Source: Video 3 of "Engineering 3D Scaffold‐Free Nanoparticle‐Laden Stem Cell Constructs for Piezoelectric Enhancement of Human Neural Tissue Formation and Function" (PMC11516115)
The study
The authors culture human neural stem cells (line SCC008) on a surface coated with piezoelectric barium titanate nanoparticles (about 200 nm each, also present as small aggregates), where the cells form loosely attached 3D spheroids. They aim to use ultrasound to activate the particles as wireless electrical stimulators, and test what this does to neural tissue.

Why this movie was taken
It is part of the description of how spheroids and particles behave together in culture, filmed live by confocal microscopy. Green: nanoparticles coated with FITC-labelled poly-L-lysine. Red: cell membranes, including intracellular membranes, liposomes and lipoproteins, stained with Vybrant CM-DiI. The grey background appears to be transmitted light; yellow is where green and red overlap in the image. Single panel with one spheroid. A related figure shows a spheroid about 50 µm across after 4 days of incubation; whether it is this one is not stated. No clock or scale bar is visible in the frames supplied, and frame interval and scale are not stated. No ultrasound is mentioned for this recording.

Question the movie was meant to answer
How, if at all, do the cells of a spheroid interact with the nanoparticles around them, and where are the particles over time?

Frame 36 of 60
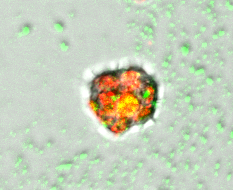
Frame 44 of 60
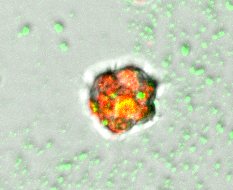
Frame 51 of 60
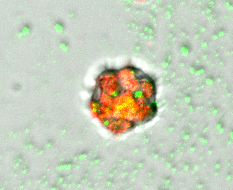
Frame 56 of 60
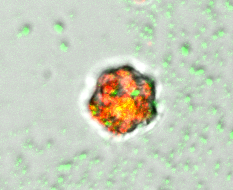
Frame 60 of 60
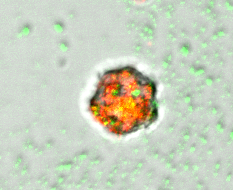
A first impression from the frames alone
Membrane overlap on the aggregate is brief, which suggests it lies in a cleft between cells. A yellow overlap patch on the aggregate's outer side is clear at about frames 33-36 and largely gone by 38-39. The aggregate then stays mostly free of CM-DiI overlap, with membrane-rich lobes around it and, late in the movie, a pale transmitted-light gap beside it. A sealed phagocytic compartment would be expected to keep some membrane around its cargo, although this dye also labels internal membranes unevenly. The inference is that a surface flap or cell edge passed over the aggregate and pushed it into an intercellular gap. This weakens the wrapping reading. If true, a spheroid could store stimulator particles between cells, where they could act on several cells at once.

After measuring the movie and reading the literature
Swallowed particle clump: between or inside cells? Unresolved
In one filmed event, a clump of nanoparticles is drawn into a ball of neural stem cells and stained cell material appears over its outer side, but that overlap fades as the clump moves inward, so the movie cannot say whether it ended up inside a cell or in a gap between cells.

Does a captured clump of barium titanate particles end up inside one neural stem cell or in a gap between cells? The tests that would decide (z-stack, extracellular quencher, electron microscopy of this clump) cannot be run on these files, and everything below comes from one event in one spheroid.

The first reader argued for a gap because membrane stain overlapped the clump only briefly. The overlap is real: it rises from 6% of clump pixels at frame 31 to 60% at 34, mostly on the outer half (83% against 22%), while whole-spheroid stain is flat. It is the largest four-frame rise among 36 rim sites.

It is not as brief as described. Overlap is about 40% at frames 38-39, 57% at 42, and 10-20% only from about 51. It falls because the clump leaves: the red patch stays at the rim while their separation grows from about 3 to 10 um between frames 34 and 45, also after correction for spheroid motion. No wrapping is seen to be lost. A closed phagosome moving inward and a clump pushed into a cleft would both look like this, so the fading does not weaken the wrapping reading.

The late dye-poor state is confirmed; overlap is then lower than at about 97-99% of random spheroid sites. That fits a cleft, but a solid object 5-6 um wide would exclude dye anywhere, and a second internal clump of unknown location also shows little overlap. Red borders the clump in all directions from frame 34, though its inner side is dim at 34-36. The late pale area lies on the clump itself. For the cleft, the clump sits where three lobes meet from about frame 47. I put cleft and vacuole at about 40% each, and a groove above or below at 20%.

Two results count against a neat story of a flap closing over the clump. The rim was already red there, and its edge stood at the same place, in frames 26-27; an indented or shadowed rim may simply have come back. And depth below the spheroid edge grows only from 8 to about 12 pixels.

No repeat exists: this movie is a crop of Video S2, and 0 of 13 nearby objects were captured by its other two spheroids.

The paper already reports particles both between and within cells, appears to illustrate this event in Fig. 2E as 'cellular internalization', and supports both locations with SEM of other samples. One-sided, hood-like cups are known in macrophages. What is left is an ambiguity in one example.

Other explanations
1. Phagocytosis by one cell (about 40%). For: one-sided cover, then inward travel; one-sided, hood-like cups are described in macrophages (PMC7948798). Against: late position at a junction of lobes; no membrane ring resolved. Not separable here from the cleft.
2. Indented or shadowed rim that comes back (about 40% as the cause of the sudden patch; compatible with any final location). For: the site was red before arrival (141 at frame 26), fell to 63 at 31 with the aggregate on it, and rose to 165 at 36; the red edge was already at y=85-86 in frames 26-27, so its 'advance' is a return. Against: at 33-34 red covers 75-83% of the outer-half aggregate pixels, not only uncovered ground.
3. Aggregate above or below the spheroid, overlapping in projection (about 20%). For: one plane, no z. Against, weakly: core red rises from 1-10 (frames 27-28) to 45-82 later, which out-of-focus light could give.
4. Bleaching, focus or display artefact (under 10% for the patch). Whole-spheroid red is constant and the rise is the largest of 36 rim sites. But green is saturated in 60-100% of core pixels and red clipping near the aggregate reaches 0.33 late, so late absolute values are weak.

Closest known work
PMC11516115, the source (opened): nearest; already states both inter- and intracellular loading and labels this kind of event internalization. Left as new: only the measured note that overlap fades because the aggregate leaves the rim, in one event, which leaves its location open. PMC7948798 (opened in passages): one-sided, hood-like cups and slower sinking phagocytosis; same geometry, but macrophages, opsonised targets and 3D data. PMC11009907 (opened in passages): nanoparticle-coated microparticles in stem cell spheroids, with minimal release to the intercellular space; co-seeded, not captured. PMC10915158 (opened in passages): cell-sized piezoelectric particles acting from the extracellular space; no spheroids. PMC8795241 (not opened, abstract): extracellular dye fills intercellular space of live spheroids; a direct test.

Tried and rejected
'Overlap gone by 38-39': rejected by a threshold sweep from 60 to 160. Patch as ordinary rim flicker: unlikely, largest 4-frame rise of 36 rim sites. Patch staying put as an effect of the fixed tracker box or spheroid drift: rejected by a local, motion-corrected tracker. Whole-spheroid bleaching: rejected. A fully unstained gap round the aggregate: not found, although inner sectors are dim at 34-36. Dye-poor core as proof of a cleft: rejected for want of a case of known location; a second internal aggregate is also nearly overlap-free. S2 as an independent repeat: rejected, S3 is its crop; search for more captures there: 0 of 13 objects near the other two spheroids. 'Edge advances' as proof of a new flap: weakened, since the edge was at the same place in frames 26-27. Against deep inward travel: in-plane depth below the spheroid edge changes only from 8.0 px (34) to about 10 (45) and 12 (54).

